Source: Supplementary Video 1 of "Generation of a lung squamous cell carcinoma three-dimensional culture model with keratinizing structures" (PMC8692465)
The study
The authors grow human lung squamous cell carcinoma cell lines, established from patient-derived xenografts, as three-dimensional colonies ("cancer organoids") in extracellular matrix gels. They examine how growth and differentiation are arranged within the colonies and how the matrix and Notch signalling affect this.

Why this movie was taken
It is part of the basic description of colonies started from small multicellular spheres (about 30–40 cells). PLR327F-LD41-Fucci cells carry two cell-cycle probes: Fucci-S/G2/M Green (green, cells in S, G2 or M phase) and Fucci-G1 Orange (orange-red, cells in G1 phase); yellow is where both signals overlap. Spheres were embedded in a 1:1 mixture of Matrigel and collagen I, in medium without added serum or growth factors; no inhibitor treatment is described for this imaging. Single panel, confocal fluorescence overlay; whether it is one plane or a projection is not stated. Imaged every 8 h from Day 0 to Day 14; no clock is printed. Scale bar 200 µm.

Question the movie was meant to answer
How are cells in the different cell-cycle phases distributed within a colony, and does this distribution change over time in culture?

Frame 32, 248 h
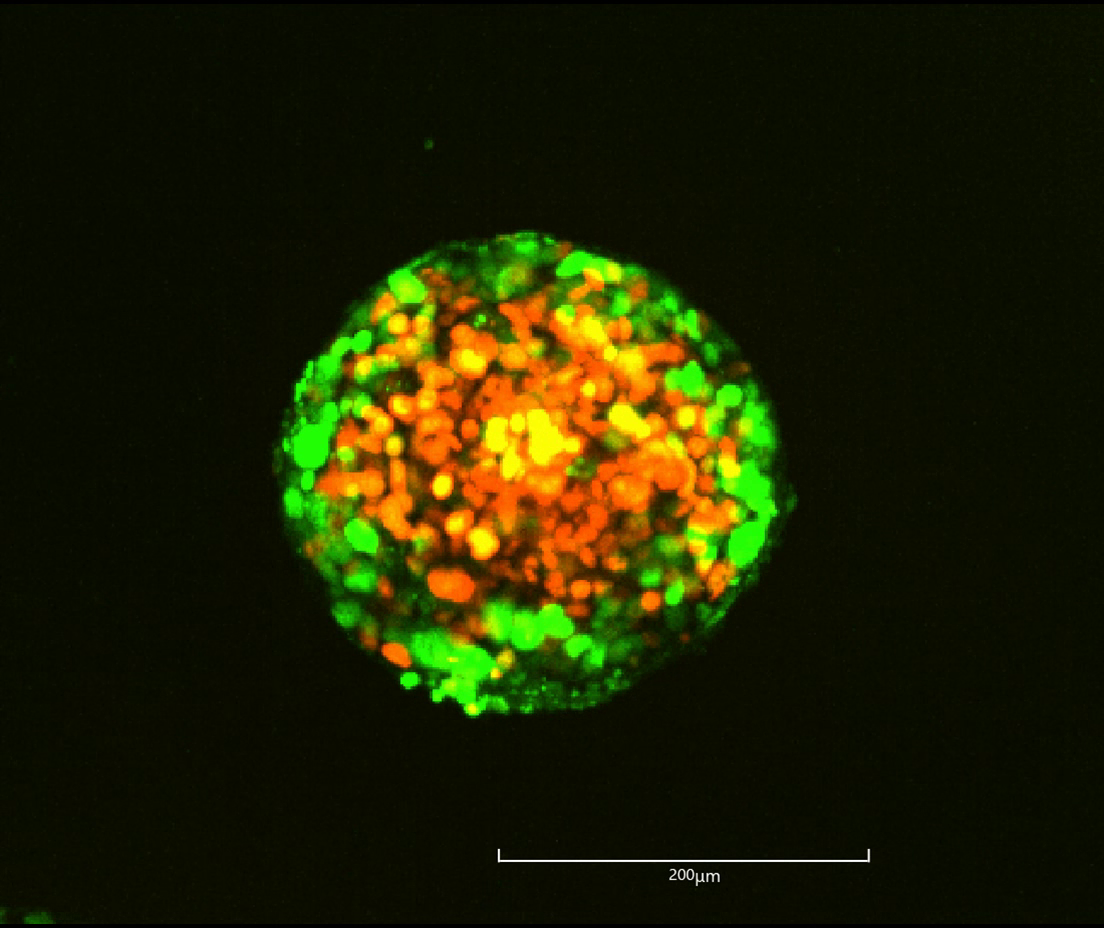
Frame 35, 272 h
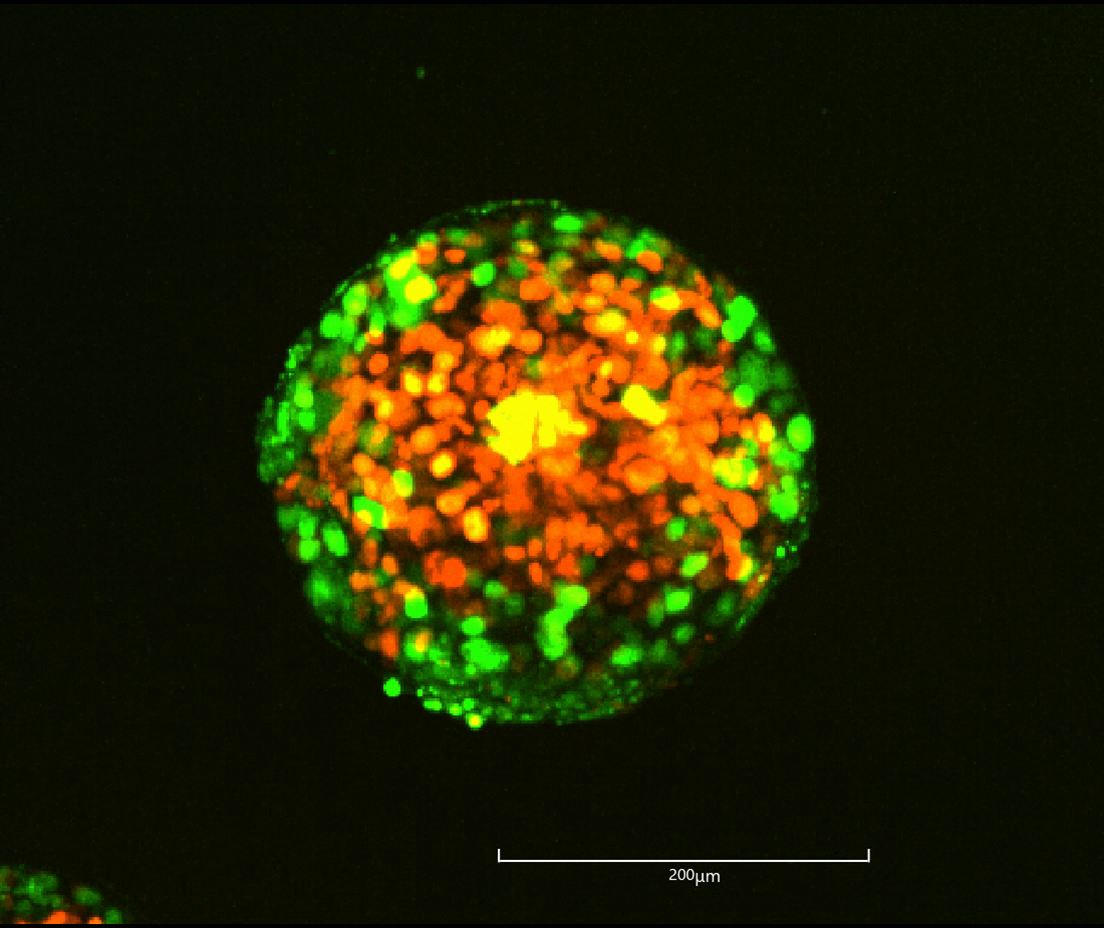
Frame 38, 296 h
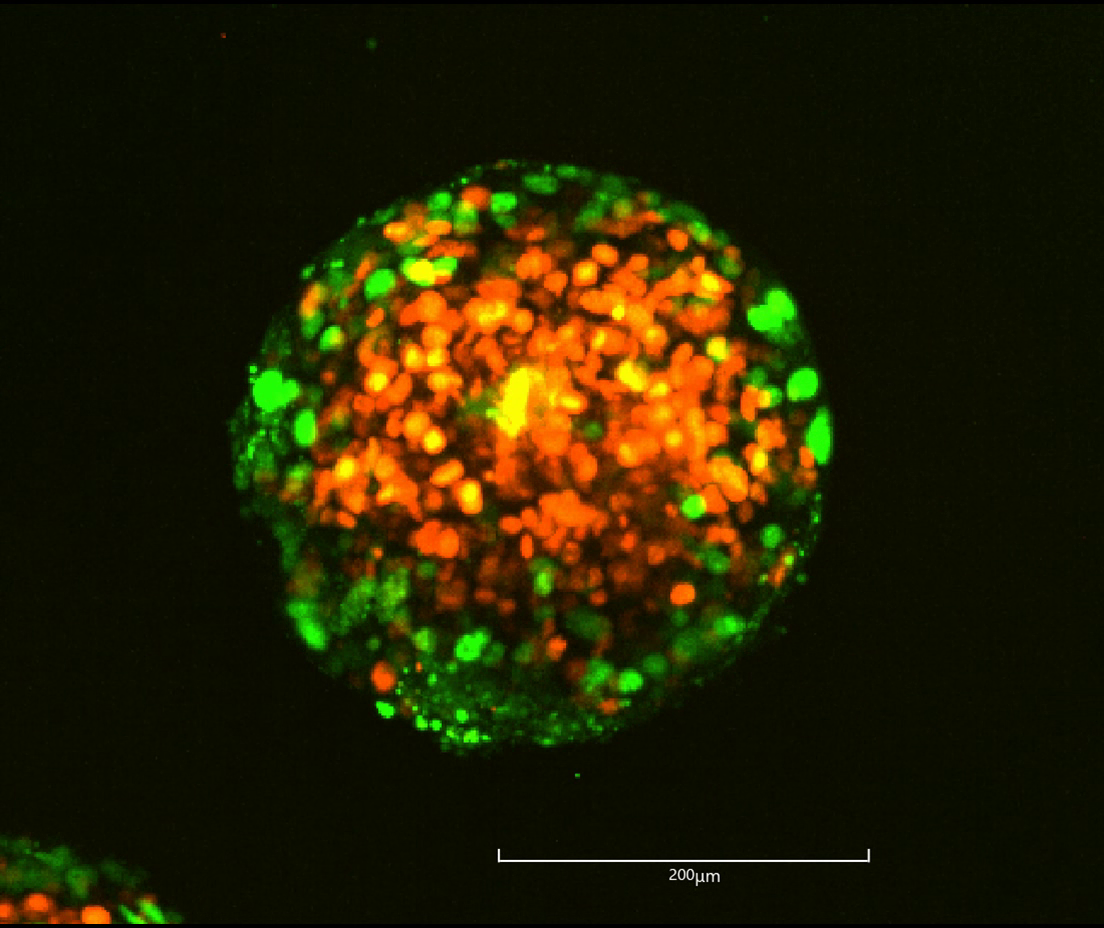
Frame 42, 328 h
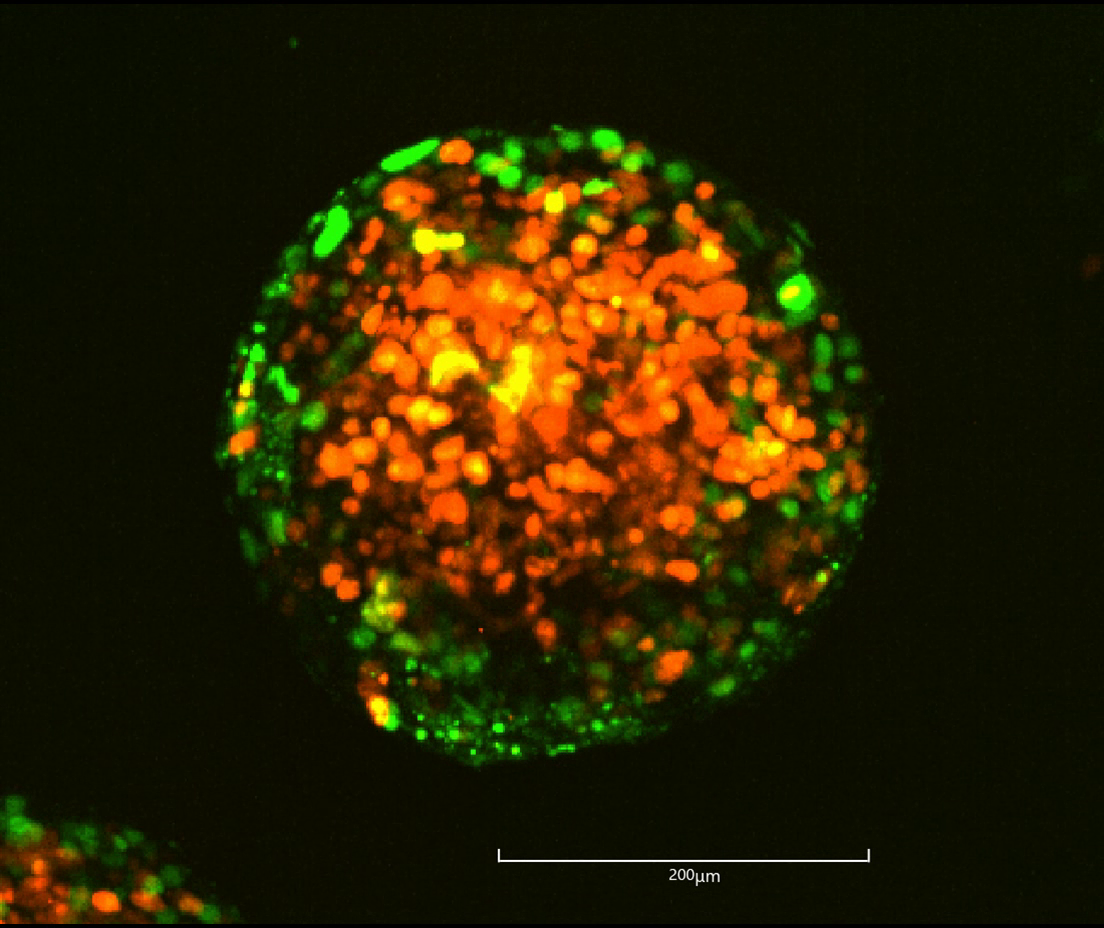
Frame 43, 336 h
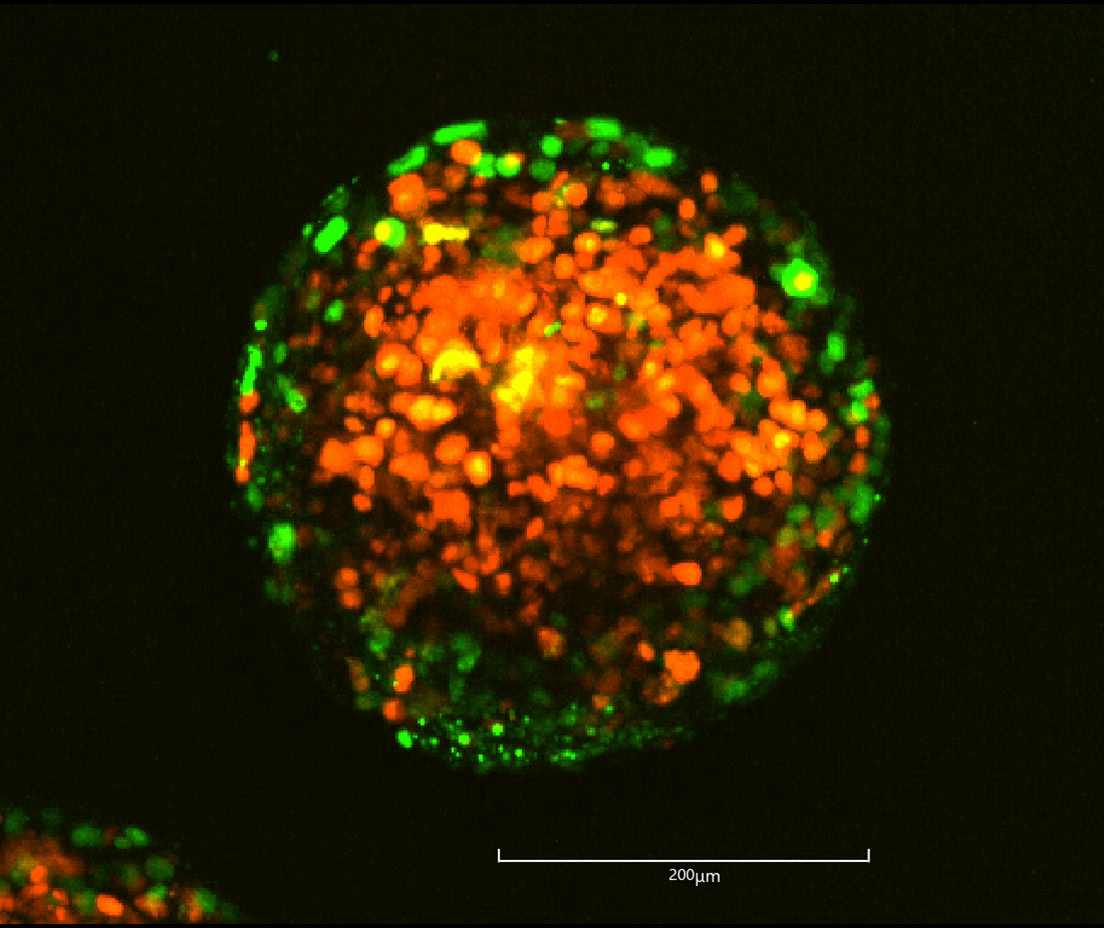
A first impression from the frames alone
Colony expansion outpaces what the dwindling S/G2/M rim seems able to supply. Seen (notes): mean diameter rises from about 321 to 351 µm between 296 and 328 h while S/G2/M-only cells fall from about 19% to 13% of the outer 25 µm, and core nuclei do not spread apart. Inference: a radius gain near 0.5 µm/h fed only by a 25 µm shell needs about 2% new shell volume per hour, a doubling time near 35 h if nothing is lost. If S/G2/M lasts 12-15 h (an assumed typical value), about a third or more of shell cells should be in S/G2/M, well above what is seen. Cells may be enlarging (as squamous cells do when they differentiate), fluid, keratin or matrix may be accumulating, S/G2/M may be unusually short, or the probe may under-report because of dimming, focus or the area-based measure.

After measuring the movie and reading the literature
Growth shortfall in tumour colony not shown
A lung-cancer colony keeps widening at its edge while its green (S/G2/M) rim looks sparser, but the claimed shortage of dividing cells rests on a pixel-area share that falls with brightness; 38 of 52 labelled rim nuclei are still green at 328 h, and because unlabelled cells cannot be counted the movie can neither show nor exclude a shortage.

The test that would settle this claim cannot be run. It needs green cells as a share of all rim cells, and the length of S/G2/M; the movie has no label for all nuclei and one image every 8 h. What follows concerns one colony.

The colony does keep widening while its green rim looks sparser. Mean diameter rises from 316 to 342 um between frames 38 and 42, at a radial speed of 0.4-0.5 um/h held since day 4. Bright-field areas of dozens of colonies also about double from day 10 to 14 (Fig 3c), so a drifting focal plane is unlikely. In 5 of 5 frame pairs from 38 to 43 the core does not dilate while the edge moves out; a synthetic 2.5% dilation is recovered. Some earlier pairs are noisier. The widening is peripheral, which argues against a filling core in these frames.

The stated shortage is not sound. It sets a needed cell share of about a third against 19-13%, which behaves as an area share: 21 to 16% or 13 to 10% by threshold alone. Artificially dimming frame 32 halves that area but removes only 10 of 69 green nuclei, and the real rim did dim, from 124 to 70. Counted as nuclei, 38 of 49 labelled rim nuclei are green at frame 38, 38 of 52 at frame 42 and 32 of 56 at frame 43; stricter size and edge rules give 23/32, 24/33 and 18/29. A real fall remains: 0.85 to 0.62 from frame 32 to 43.

Whether births suffice is open. A 25 um shell needs about 0.26-0.33 of its cells in S/G2/M, if that lasts 12-15 h. Frame 42 meets this if the rim section holds no more than 115-146 cells (strict count 73-92), with 52 (33) labelled. A shortage thus needs at least about as many unlabelled as labelled cells. That is possible: in both fixed Fucci colonies many rim DAPI nuclei carry little Fucci colour, and by eye perhaps a third are green, near break-even. My total-count test failed its zoom control, so I do not claim that cell number rose.

Enlargement or endoreplication, known in keratinocytes (PMC3004957), is neither needed nor excluded; one rim nucleus stays large and green for 24 h.

The source paper already reports the peripheral growth and static G1 core, and PMC8741212 already writes spheroid growth as a rim budget. The mismatch as stated is a measurement artefact; the question beneath it stays unanswered.

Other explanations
1. Cell enlargement with squamous differentiation or endoreplication supplies a material part: about 20%. For: giant nuclei in H&E; one rim nucleus looks large and green in each of frames 40-43 (1 case, by eye). Against: orange nuclear median area does not rise (182-191 um2 at frames 35-38, 152-160 at 41-43), though this is nuclear size of inner cells, not cell volume. Cell volume untested.
2. Fluid, keratin or matrix building up in the core: about 5% for frames 38-43. For: cavity in Fig 4a H&E, small voids in Fig 4f. Against: no core dilation in 5 of 5 pairs. Accumulation within the rim itself is untested.
3. Section plane moving toward the equator: under 5%. Steady growth since day 4; bright-field extended-focus areas of 35-52 colonies about double from day 10 to 14 (Fig 3c by eye), against 1.85x here.
4. Unusually short S/G2/M: about 5%, untestable at 8 h.
5. A true fall in the cycling share: likely real in part (0.85 to 0.62 of labelled nuclei, frames 32-43) and compatible with every option above.

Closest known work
Nearest opened: PMC8741212 (passages): FUCCI melanoma spheroids, cycling periphery about 35 um thick, dR/dt written as production in the cycling region minus necrotic loss. Same rim-budget logic; differs in tumour type and in reaching a limiting size.
PMC8692465 (source, opened): same rim, static G1 core and growth; no budget.
PMC3598667 (passages): Capan-2 FUCCI spheroids scored per DAPI nucleus against depth, Fucci-green lost at about 120-150 um; it has the denominator missing here.
PMC3004957 (passages): differentiating keratinocytes endoreplicate and enlarge, in skin; bears on rival 1.
PMC8984298, PMC7455028: search openings only.
Left as new: only that in this one colony the core does not dilate in frames 38-43 while the edge advances, a number for what the source says in words.

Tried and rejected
Total nuclei against area, to tell more cells from bigger cells: log-log slope 1.05 (frames 23-43), but zooming one frame to 1.21x area raised the count 301 to 348 when it should not change; rejected, and 'full-packing' shares built on it withdrawn. H&E for absolute density: scale-bar doubt. DAPI denominator from Fig 4f,g: too blurred to count. Debris and ragged mask: tested by size filter, upper half and convex hull; green still 0.62-0.77 of labelled rim nuclei >=60 um2 in frames 38-43, but absolute green counts fall by about a third at frame 42 (38 to 24). Timing S/G2/M by tracking green nuclei was not attempted.

